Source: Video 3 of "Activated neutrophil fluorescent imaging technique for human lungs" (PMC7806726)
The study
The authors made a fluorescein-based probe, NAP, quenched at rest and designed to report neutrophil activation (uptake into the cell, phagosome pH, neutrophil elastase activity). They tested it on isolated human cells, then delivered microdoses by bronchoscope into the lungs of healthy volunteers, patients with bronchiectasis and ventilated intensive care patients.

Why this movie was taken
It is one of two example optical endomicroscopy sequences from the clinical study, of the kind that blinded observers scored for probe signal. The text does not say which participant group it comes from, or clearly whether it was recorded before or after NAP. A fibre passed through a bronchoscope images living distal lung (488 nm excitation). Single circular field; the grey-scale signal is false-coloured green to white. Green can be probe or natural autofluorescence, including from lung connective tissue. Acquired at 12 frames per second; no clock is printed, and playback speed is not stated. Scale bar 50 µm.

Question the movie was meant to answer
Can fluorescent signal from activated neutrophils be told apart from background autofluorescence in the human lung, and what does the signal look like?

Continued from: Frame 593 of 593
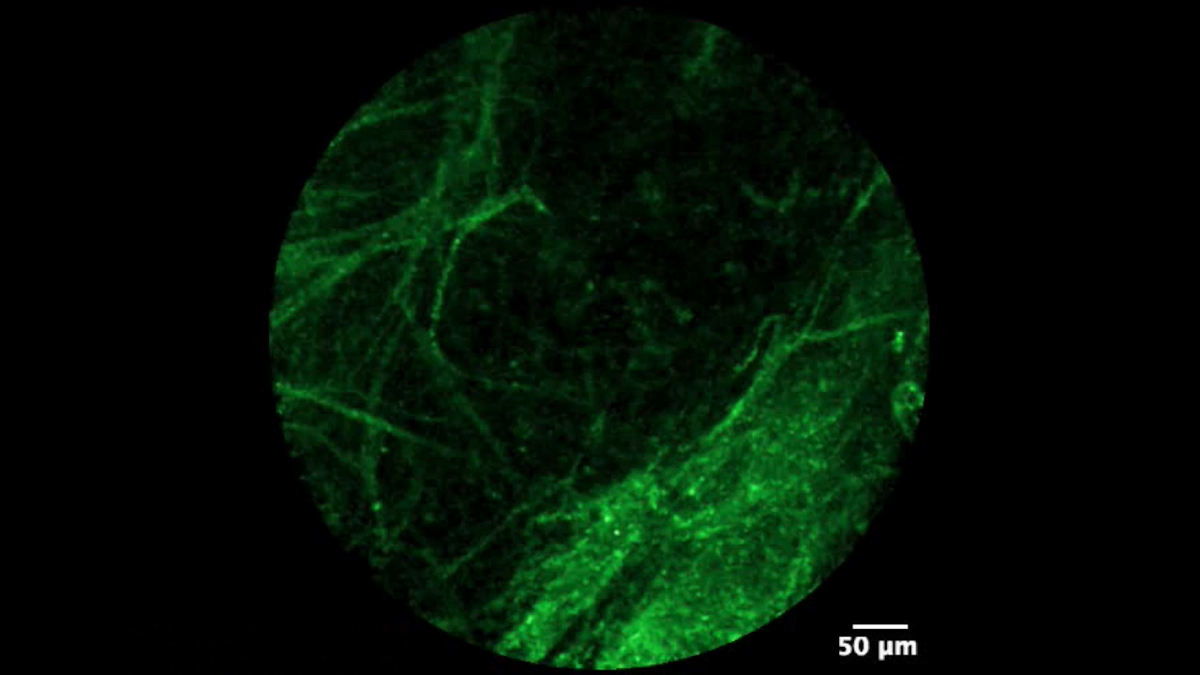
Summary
The distal lung's air spaces are held open by a recoiling elastin and collagen scaffold. Elastin fluoresces naturally under 488 nm light in other work (PMC7202624), whereas neutrophils should add probe signal only once activated. The file shows each image twice, so its 297 distinct images, at 12 per second, cover about 25 s.

Thick, branching strands, probably elastin-rich, lay almost still for much of the first 9 s, apart from a one-second slide before 3 s. Between about 3 and 6 s, two spots glided about 110 and 140 µm, probably in fluid. From about 9 to 12 s the network slid quickly past the fibre tip, revealing a Y-shaped branch, its bright anchorage and a granular, probably fibre-laced wall. Pulls and rests followed until the end, about two seconds apart. The curled cord travelled roughly 450-500 µm between 12 and 25 s, while other parts moved less, so the tissue folded or tilted. By 20-25 s, curved fibres framed a dark hollow, probably an air space. A two-second rhythm, about 30 per minute, suits rapid or assisted breathing better than a heartbeat, but nothing in the movie records the force.

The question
The movie answers this partly. Scaffold can be recognised by its long, branching, connected fibres (frames 1, 247 and 283) and by moving as a network. Activated neutrophils, expected as compact cell-sized signals, cannot be identified with confidence. Candidates include the early gliding spots (by frame 149), the body that crossed the hollow (by frame 411), patches in the hollow (frames 459 and 571) and points in the sheet (frame 593). Independent movement does separate some of these from the scaffold, but macrophages or debris fit equally well, and fibre folds or deeper tissue could explain others. Several bright points dispersed and reformed as tissue tilted (frames 267-283). Without cell identity or a confirmed before-and-after NAP comparison, neither brightness nor size establishes activation.

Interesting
The scaffold's later travel was stepwise and one-way, with no measurable return between pulls. Simple breathing should bring tissue back, so the fibre tip may stick and slip across it, ratcheting with each breath, or the lung may be slowly changing volume. I am confident of the net drift and the rhythm but not their cause. Recording airway pressure, ECG and probe force alongside imaging, with a breath-hold, would separate these.

A slack fibre looped and folded into a hairpin while its tip stayed nearly still (frames 337-411), and other fibres ended as curls (frames 283, 459 and 593). This could be normal slack at low lung volume, probe compression or broken elastin. I am moderately sure of the folding and unsure of damage. Imaging excised lung at controlled inflation, with and without elastase, would test it.

The early spots glided at about 35-45 µm/s on average, against about 18 µm per minute for crawling neutrophils (PMC2912851), so fluid probably carried them. Later a body in the hollow moved nearly 60 µm while the scaffold rested (by frame 411), and a patch drifted against the scaffold before riding with it (frames 495-531). A layer at another depth remains possible. Faint rings 40-60 µm across, probably bubbles (by frame 363), also point to a fluid film. Depth-resolved imaging with inert beads and cell-specific labels could measure the flow and identify the cargo.

